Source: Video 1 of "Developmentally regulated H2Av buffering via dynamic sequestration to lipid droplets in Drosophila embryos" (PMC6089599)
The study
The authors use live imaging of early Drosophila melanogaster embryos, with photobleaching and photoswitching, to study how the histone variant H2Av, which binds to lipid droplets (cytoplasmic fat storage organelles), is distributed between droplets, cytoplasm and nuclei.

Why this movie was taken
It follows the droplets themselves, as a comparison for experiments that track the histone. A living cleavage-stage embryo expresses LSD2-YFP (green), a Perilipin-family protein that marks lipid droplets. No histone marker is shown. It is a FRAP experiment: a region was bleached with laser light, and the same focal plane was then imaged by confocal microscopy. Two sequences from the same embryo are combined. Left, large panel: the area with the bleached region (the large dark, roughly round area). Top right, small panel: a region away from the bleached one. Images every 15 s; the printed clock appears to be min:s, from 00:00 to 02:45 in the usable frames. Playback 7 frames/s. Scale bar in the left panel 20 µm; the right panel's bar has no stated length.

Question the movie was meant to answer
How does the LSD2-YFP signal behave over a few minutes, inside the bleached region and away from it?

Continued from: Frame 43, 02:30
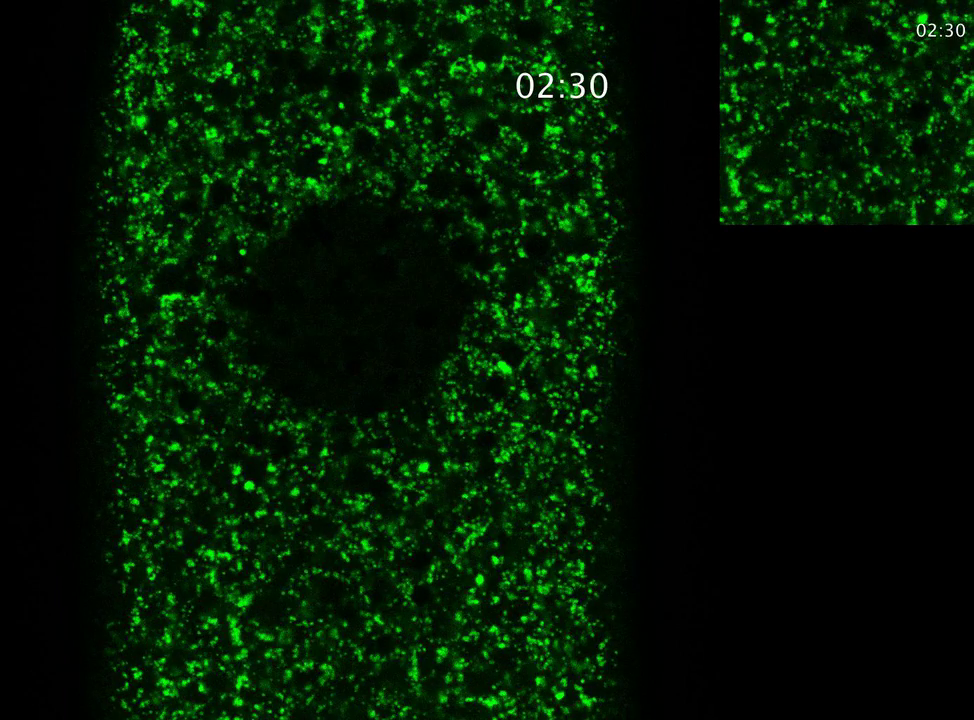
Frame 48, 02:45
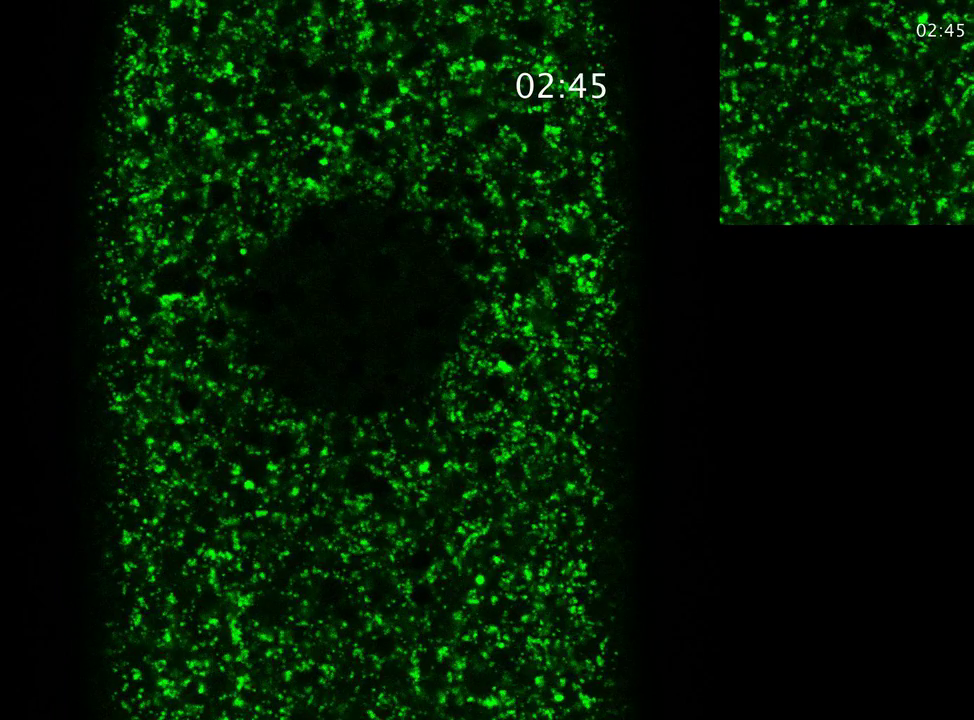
The droplets end the recording mostly as they began it, keeping most of their LSD2 and mixing only locally. At 165 s the bleached interior has no bright puncta, and its margin has not moved in. Its haze, however, stands at about 18% of the surrounding level on the display scale, more than double the start, with faint spots deep inside. Outside, a chain of puncta above and beside the region disperses in this interval, while below and to one side droplets complete a thin row roughly 10 µm long, probably along a microtubule track or a yolk surface. The large cluster near the margin and the lone punctum opposite stay put, and unbleached cytoplasm has hardly faded.

One alternative remains: intense bleaching could have damaged the treated cytoplasm, stiffening it or stopping motors so that neighbouring droplets cannot enter. Darker bodies in the haze hold their places, but similar gaps outside do too, so their stillness does not show damage. Droplets moving up to the margin suggest any harm is confined, and some faint spots inside seem to shift by up to about a micrometre, though they are too dim to track surely. Imaging the bleached droplets with a separate fat dye would test this.

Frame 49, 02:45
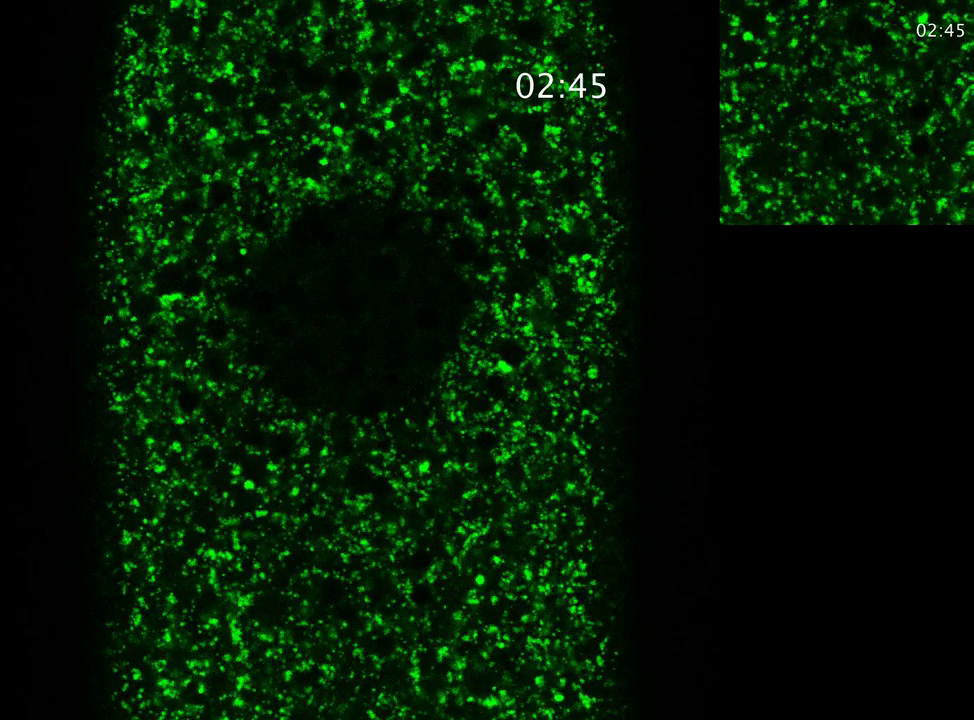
The droplets show no new behaviour here: the clock still reads 02:45 and every punctum, including those along the bleach margin, is where it was. Earlier 15 s steps always shifted the small puncta, so this is almost certainly the same image repeated. Its stillness says nothing about droplets stopping or motors stalling, and it adds no time to the recovery test.

The conclusion therefore still rests on 165 s of observation. Over that time, droplets carrying LSD2-YFP rearranged locally outside the bleached region but did not move visibly into its interior. The interior regained only about a tenth of the surrounding signal, evenly and as haze with faint spots, so slow LSD2 exchange is possible but most of the coat was not replaced. A histone signal that returned much more fully within this time in a similar bleached area would be hard to explain by whole droplets moving in, and would point to H2Av exchanging between droplets, probably through the cytoplasm.

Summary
The early embryo is a syncytium, so no cell membranes fence in its lipid droplets. LSD2, a perilipin, coats these fat stores. Bleaching leaves the droplets presumably in place but darkens their LSD2-YFP, so signal can return either with travelling droplets or with exchanging LSD2.

From 00:00 to 02:45, labelled droplets did not refill the region, about 50 µm across: no bright puncta appeared in its interior and its margin did not advance. A faint haze nevertheless rose at every step, from about 8% to 18% of the surrounding level on the display scale, fastest in the first 15 s. It rose about equally near the margin and deep inside, far less in the darker bodies that are probably yolk vesicles, and faint spots emerged in it at nearly fixed places. This could be a small soluble LSD2 pool, slow exchange onto resident droplets, or YFP leaving a reversible dark state.

Outside, most puncta stayed within about half a micrometre over 15 s, and small ones drifted out of register over two minutes or so. Several large clusters and droplet-free gaps stayed put. A curved row of droplets beside one gap was present at 01:00, loosened, re-formed at 01:30 and loosened again by 01:45. The droplets thus mixed locally, without net flow.

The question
Inside the bleached region, LSD2-YFP recovered only slightly over 165 s: about a tenth of the surrounding signal, as even haze with faint spots and no bright puncta. Away from it, the signal held within about 1% while puncta rearranged locally, so imaging loss does not hide a large recovery. The comparison panel repeats cytoplasm just below the bleached region, so it adds no independent sample.

The movie answers this clearly for bulk recovery over these minutes. It answers only partly why: slow LSD2 exchange, a soluble pool, recovering YFP, limited droplet mixing and laser damage are not fully separated. It shows no histone, so it says nothing directly about H2Av, and one embryo cannot show how typical this is.

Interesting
1. The bleached cytoplasm steadily regains a faint signal without an inward front. The rise is fairly certain, its cause is not: reversible photoswitching is a known FRAP artefact [PMC4169462]. Measure raw intensities in embryos bleached throughout, where only YFP recovery is possible, and repeat with a dye-labelled tag that does not photoswitch.

2. Large LSD2 bodies persist while small puncta lose register: the cluster beside the bleached region and a compact one below it remain from 00:00 to 02:45. Big clusters may be wedged or tethered, or some may be single large droplets. Persistence is fairly certain, its cause is not. Track them in 3D with a fat dye, then inhibit kinesin-1 or depolymerise microtubules.

3. Droplets repeatedly line up: along one droplet-free gap at 01:00 and 01:30, and in a row roughly 10 µm long below and to one side of the region by 02:45. Yolk vesicles or microtubules may guide droplet traffic. Confidence is moderate for the rows but low for guidance, because a depth shift could reveal them. Image yolk, droplets and microtubules together in fast volumes.

